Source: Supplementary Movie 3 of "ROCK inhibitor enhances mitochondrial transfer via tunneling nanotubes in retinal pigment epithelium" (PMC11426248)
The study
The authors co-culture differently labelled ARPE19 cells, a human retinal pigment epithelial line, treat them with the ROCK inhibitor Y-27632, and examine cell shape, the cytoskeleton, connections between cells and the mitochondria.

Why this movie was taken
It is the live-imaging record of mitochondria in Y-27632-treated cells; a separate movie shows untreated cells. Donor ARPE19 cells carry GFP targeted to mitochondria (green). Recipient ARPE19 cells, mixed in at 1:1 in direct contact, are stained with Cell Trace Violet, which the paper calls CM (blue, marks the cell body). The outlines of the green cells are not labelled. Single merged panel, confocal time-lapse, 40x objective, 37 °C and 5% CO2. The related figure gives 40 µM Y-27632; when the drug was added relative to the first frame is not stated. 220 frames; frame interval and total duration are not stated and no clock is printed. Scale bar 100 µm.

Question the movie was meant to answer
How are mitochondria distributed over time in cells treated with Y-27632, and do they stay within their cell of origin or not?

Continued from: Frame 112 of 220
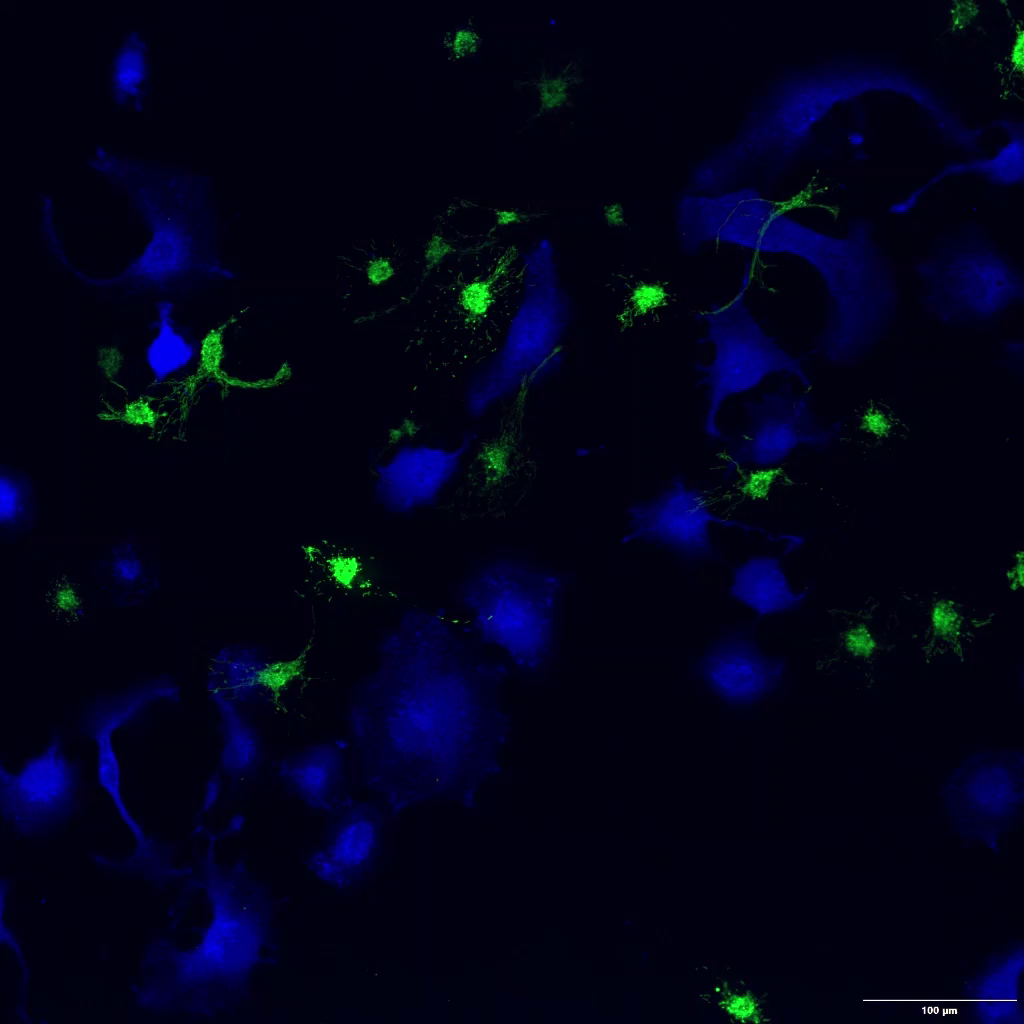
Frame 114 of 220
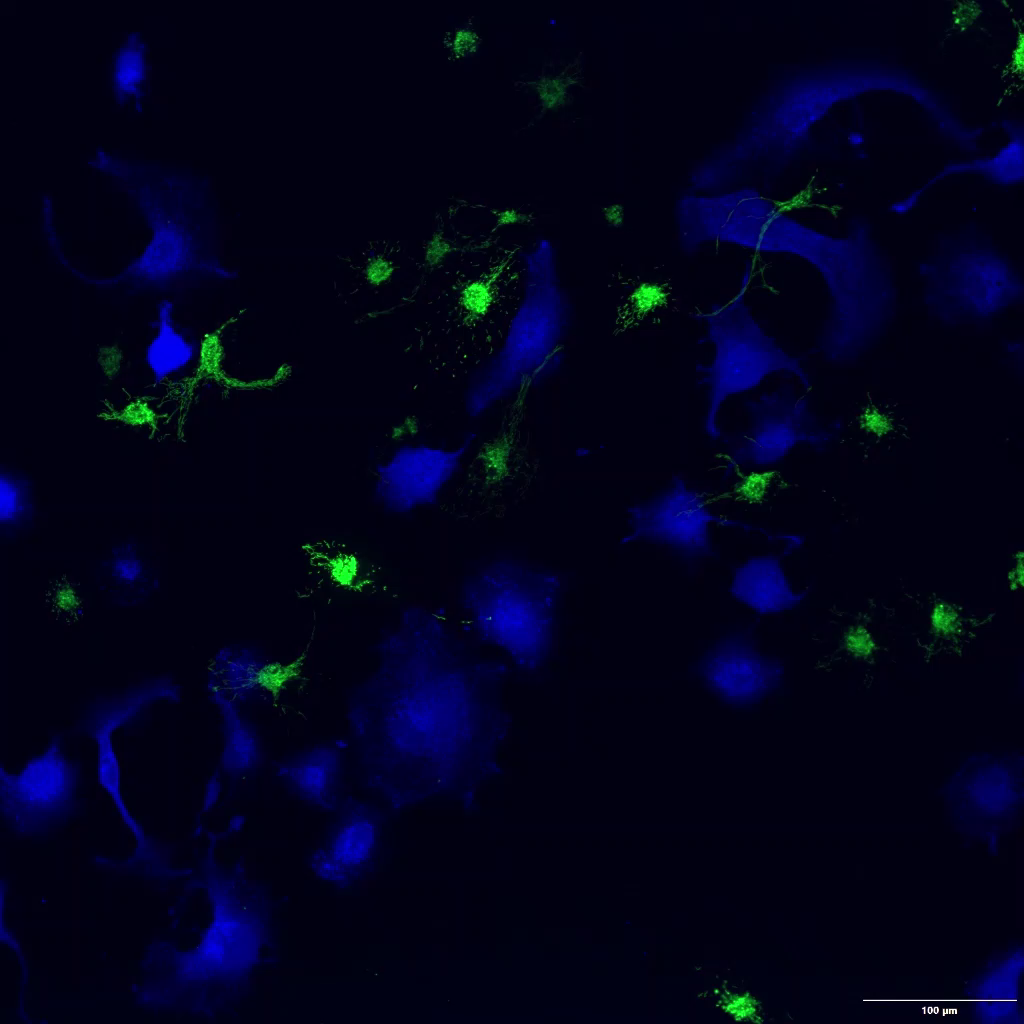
The right-side donor keeps migrating toward the recipient ahead of it, and its leading mitochondria gather into a tighter bundle that now reaches over that cell's CM-filled body, not just its edge. The bundle remains joined to the donor's perinuclear mass, so a donor protrusion lying over or under the recipient explains it best. A few mitochondrial pieces stay behind over the thin margin of the small recipient the donor has passed. They could be in a thin trailing process or have been left in that cell, and only their later movement can help separate these.

At the giant-cell bridge, the file still runs past the recipient's far corner and its end now curls up into CM-free space, while the second branch holds its place in the gap beneath the giant. Both ends lying outside CM favour a donor process passing alongside over delivery into the recipient.

The rod beside the lower-centre donor looks more compact but stays at the recipient's margin. Pieces still trail behind it toward the donor, so transfer remains unproven.

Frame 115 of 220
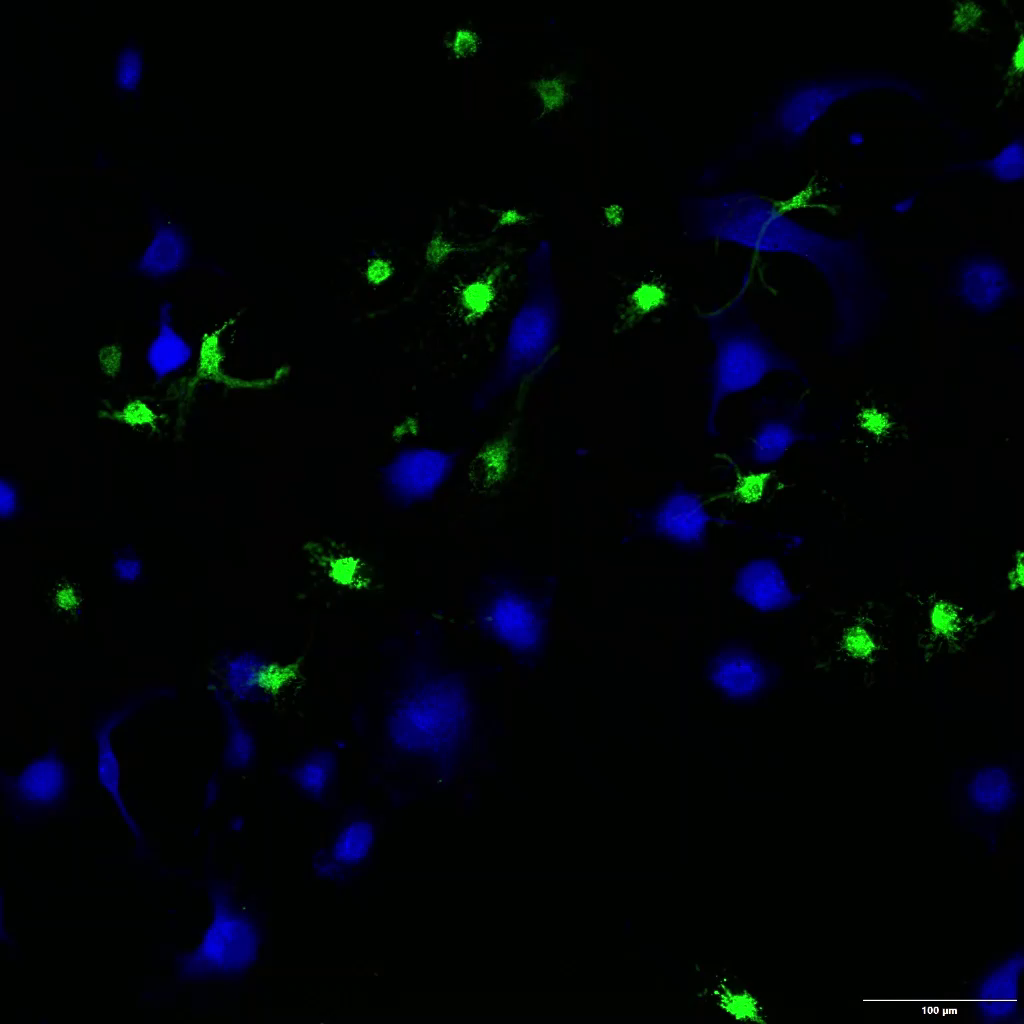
The cells probably did not move or retract in this one step. Every recipient across the dish loses its thin margins and tails at once while its thick body sharpens, the reverse of frame 93, so the focus has most likely risen from the substrate into the cell bodies.

The shift does show how the cells are layered. Donors keep a bright, dense mitochondrial mass around the nucleus at this height, while the files in their processes blur or fade, so those processes probably run low, near the substrate. The right-side donor's bundle over the neighbouring recipient fades as that cell's body sharpens, which suits a donor process passing beneath it, although mitochondria in the recipient's basal cytoplasm would fade too.

The rod beside the lower-centre donor is now barely detectable, so it also lies low; its fading is not evidence of loss. No recipient reveals a separate GFP network in its thicker body, so transfer remains unproven.

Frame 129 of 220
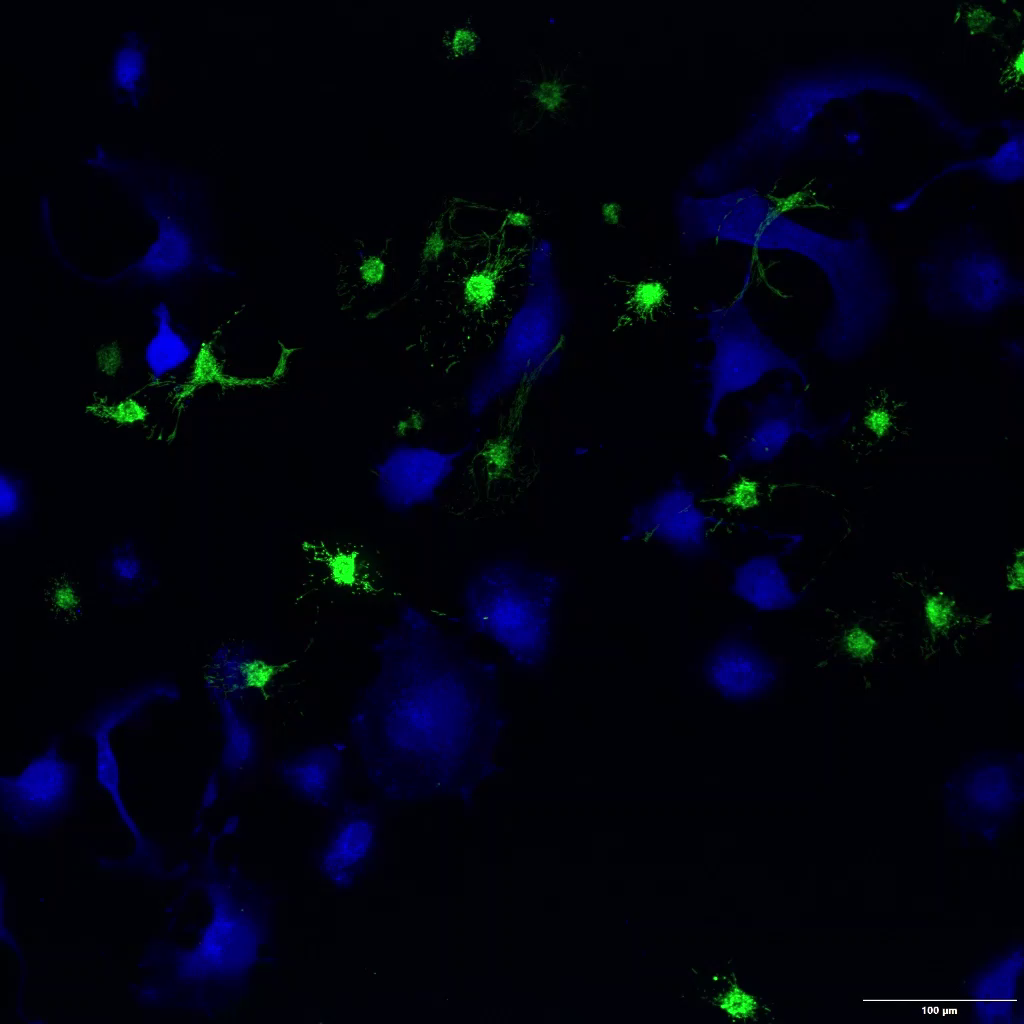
The right-side donor pushes mitochondria all the way across the recipient ahead of it. Its leading file lengthens over the CM-labelled body, reaches the far margin, then breaks into shorter pieces. Early on the file traces back to the donor, so a process crossing the recipient remains likelier than delivery, but the far pieces are now a second transfer candidate. A bright spot over the body of the small recipient it passed earlier is a third. The donor also shows a thin, broken arc of mitochondria on its opposite side, probably in a long process, while its perinuclear mass advances only slightly.

Focus drifts back toward the substrate, so the broader recipient margins are not necessarily new spreading. The lower-centre rod is clear again and still inside its recipient's margin, confirming that it was not lost. Its persistence suits retention, although pieces in the gap could still mark a donor process.

At the giant-cell bridge, the file along the recipient's margin breaks up but leaves a piece at its far end, so the process probably persists with fewer mitochondria in it. Near the end of the interval a faint thread drops from this file over the recipient's CM-labelled body, overlap that needs following. The branch in the gap grows longer and denser. I see no independent GFP network established in a recipient.

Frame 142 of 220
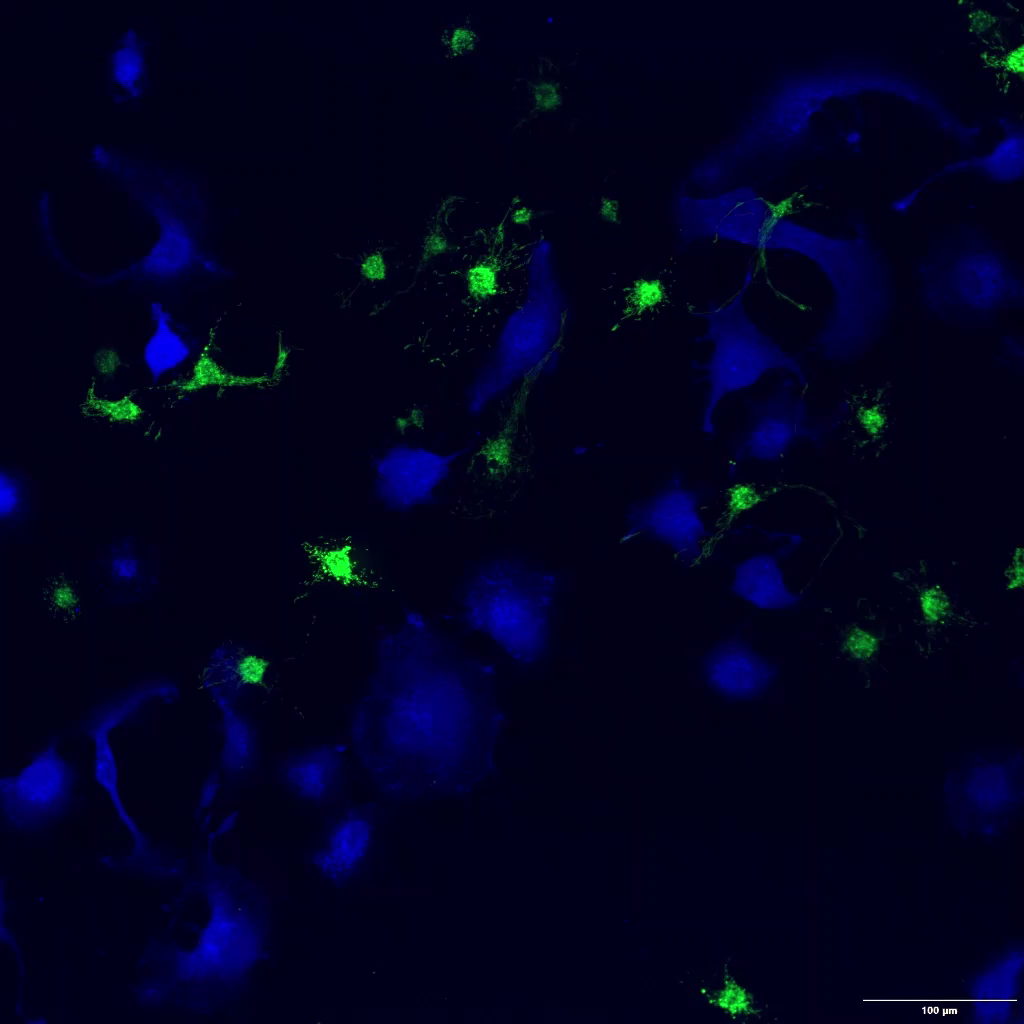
The bright lower-centre donor takes its mitochondria back. The rod inside the neighbouring recipient's margin leaves, pieces in the gap shift donorward as a short file, and that file shortens into the donor's network. This fits retrograde transport or withdrawal of an unlabelled donor process. I was wrong to read the rod's persistence as suiting retention; it more likely never left the donor. Focus is a poor explanation, since thin files elsewhere stay visible.

The right-side donor likewise clears most mitochondria from the recipient it had crossed. Its leading file swings to that cell's lower edge and thickens, as if the process were redirected; a streak stays at the recipient's far tip, and a faint dotted line across the cell briefly joins it toward the donor, so a thin process probably still spans the recipient. The spot over the small recipient moves off that cell's body toward the donor, which weakens it as a transfer candidate. The donor's opposite arc fills in as a long, curved, forked file, probably by transport along an existing process.

At the giant-cell bridge, the thread over the recipient's body lengthens to roughly 20 µm while continuous with the donor's file, then disappears, and the file refills out to its far end; that looks like a side branch of the donor's process, not delivery. The branch in the gap lengthens. The left-hand pair's link thins again. I see no stable delivery to a recipient.

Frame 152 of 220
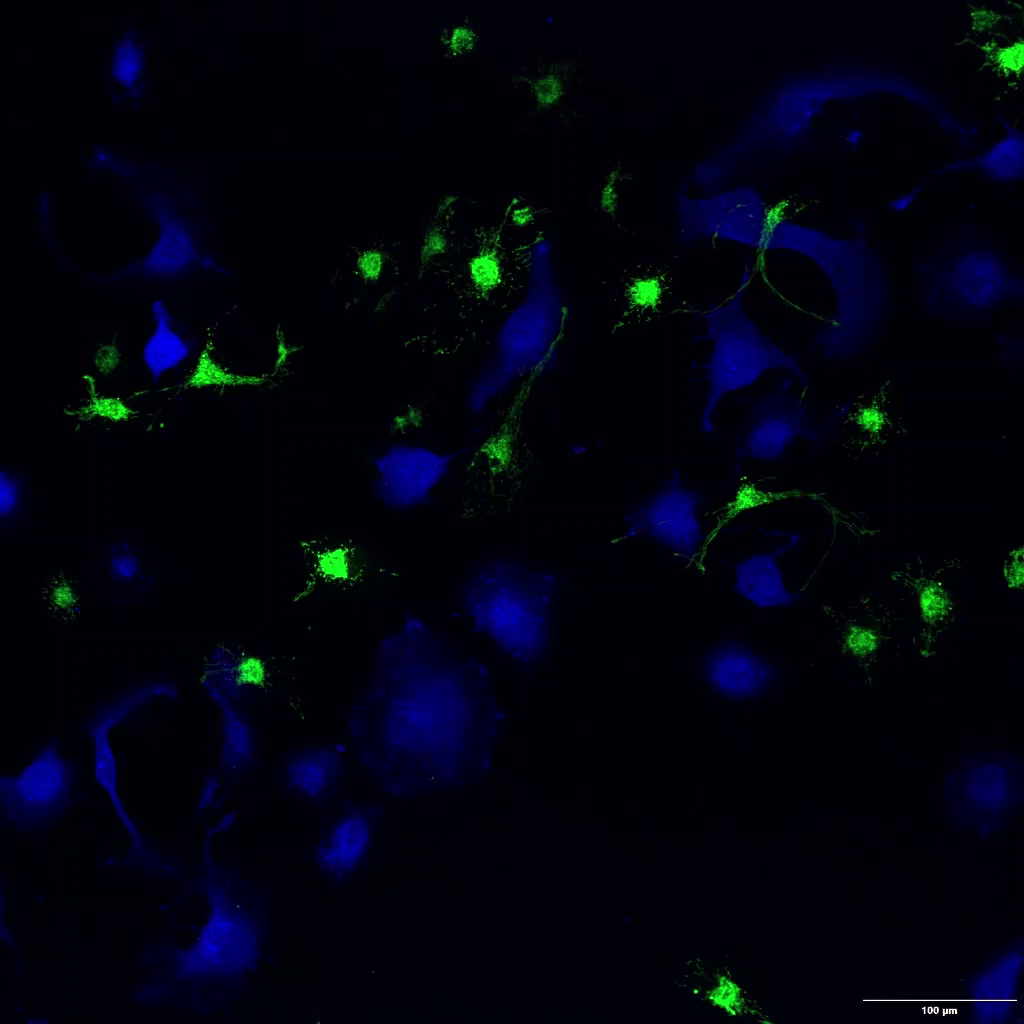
The donors are now loading mitochondria into long arms of their own rather than into recipients. In the right-side donor, the curved arc fills into a nearly continuous, forked bundle that balances the arm beside the recipient it had crossed, so the cell becomes two-armed while its nuclear region barely moves. All donor signal looks somewhat brighter here, but the added continuity suggests net outward transport, probably along bundled microtubules. The pieces it left behind near the small recipient travel back to its own edge, so they were probably in a trailing process all along.

At the giant-cell bridge, the donor draws in its spread upper filaments and lengthens the branch in CM-free space until it meets the giant's curved edge. The coordinated loss and gain suggests it is redistributing one network. The lower-centre donor instead extends a file away from its former recipient, and the left-hand pair's outer member shifts away, leaving a thin link.

The streak at the crossed recipient's far tip persists and now projects beyond the CM-labelled margin. Thin segments strung across the cell line it up with the donor in several frames, which makes a donor process its likelier owner, although the membrane is unlabelled.

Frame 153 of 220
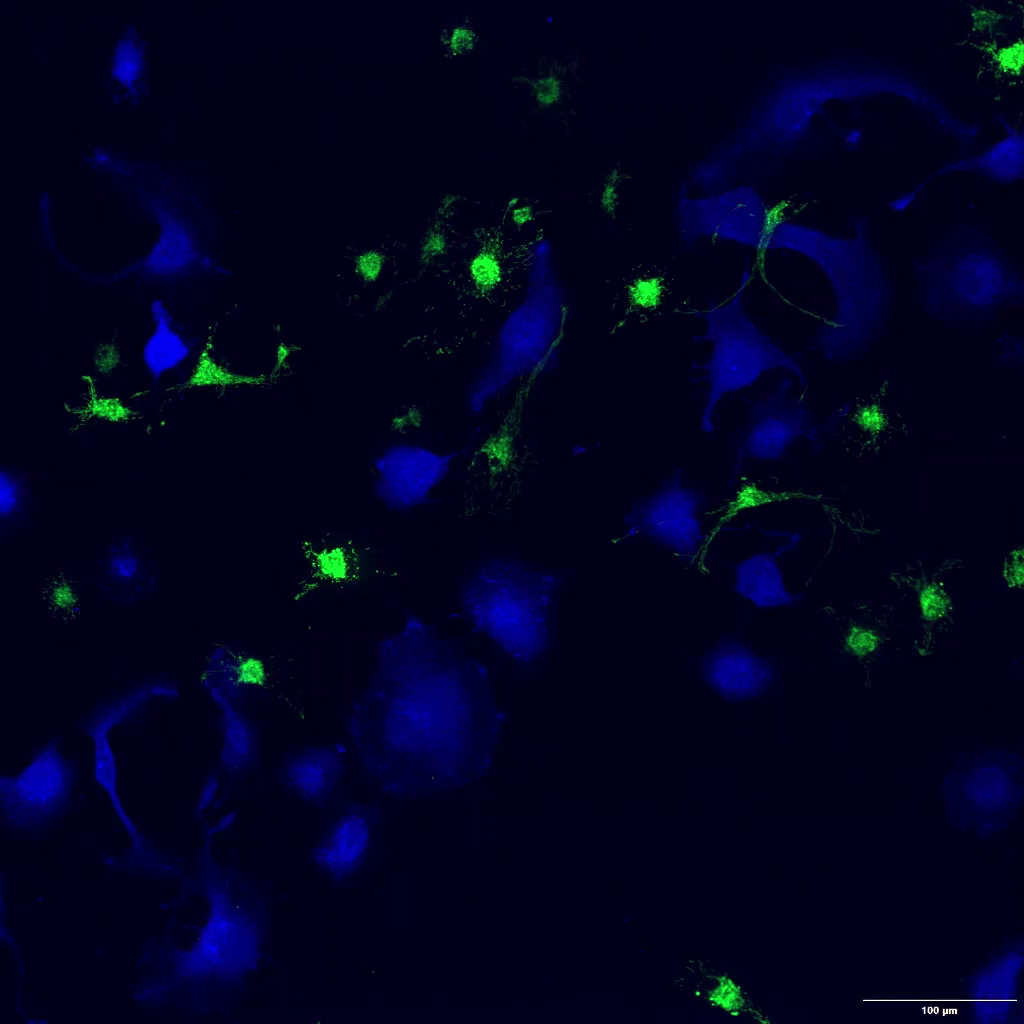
The cells probably did not rearrange in this single step. GFP dims slightly in donors across the dish, including isolated ones, while CM signal rises by the same amount in cells and bare substrate, which makes faint margins and tails, such as the curved tail above the left-hand pair, easier to see. A change in detection or display explains this better than a focus shift or every donor losing mitochondria at once.

The left-hand pair's link now appears as separate pieces along the same path, so its continuity at frame 152 may have been partly a brightness effect; mitochondria are probably sparse there, and a gap does not show that the process broke. The right-side donor keeps its forked, two-armed network despite the dimming, which supports real redistribution within that cell. The branch at the giant-cell bridge also still reaches the giant's curved edge.

The streak at the crossed recipient's far tip stays put, and thin segments across the cell still line up between it and the donor, so a donor process remains its likelier owner.

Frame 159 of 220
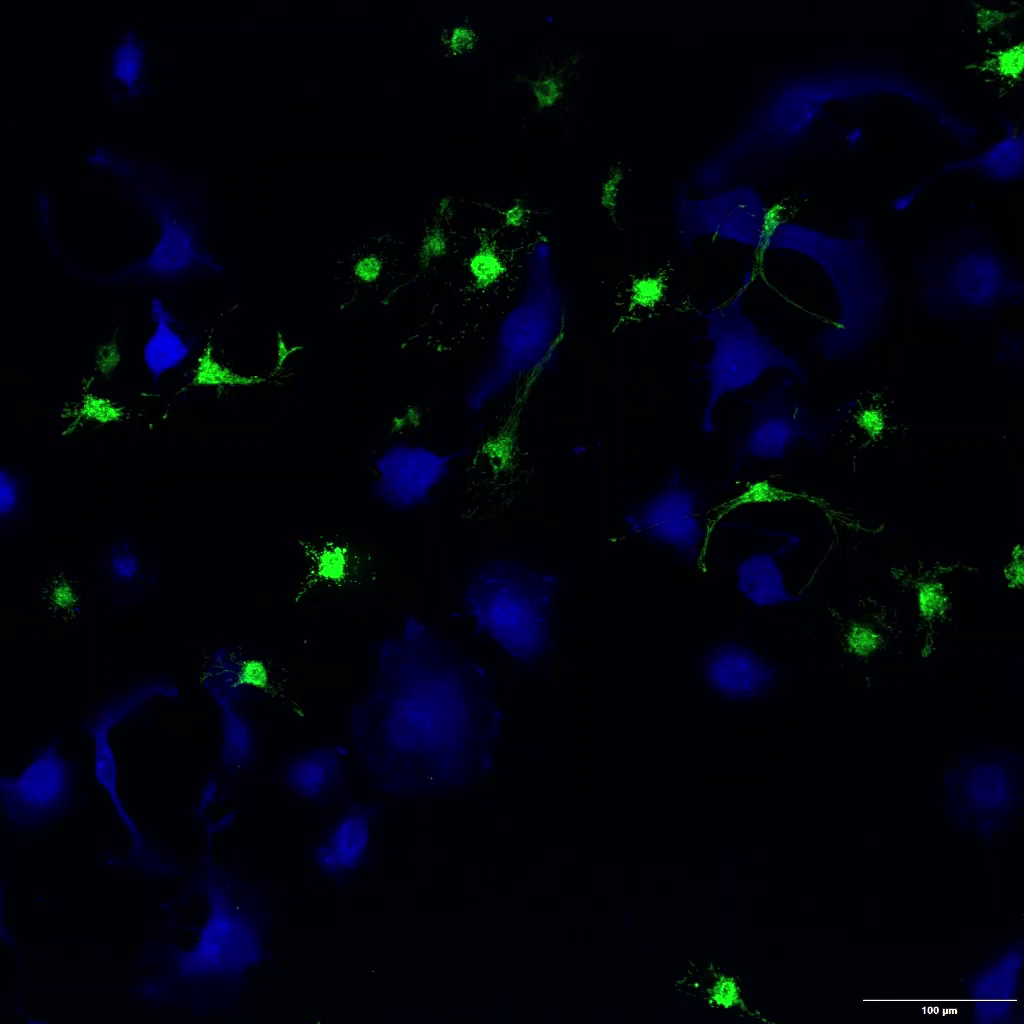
The donors keep redistributing mitochondria among their own processes. In the right-side donor, the nuclear region slides about 9 µm toward the far arm, so the network becomes a more even arch, and its thin lower branch can be traced to the pointed corner of the round recipient beneath the arch, still contact without visible entry. A dotted file crosses the previously traversed recipient along the same line as before and now runs almost unbroken from the donor's arm to the far-tip streak. That persistence makes a donor process the likelier owner and weakens this transfer candidate, although the file is near the detection limit.

The outer member of the left-hand pair drops its upper branch and builds an arm pointing away from its partner as it edges outward, leaving only scattered pieces between them. At the giant-cell bridge, the branch touching the giant's edge holds while the opposite one breaks up, probably uneven transport within one cell. The lower-left donor's file on the side away from its recipient fills in. Recipients barely change, and none contains a clear GFP network.

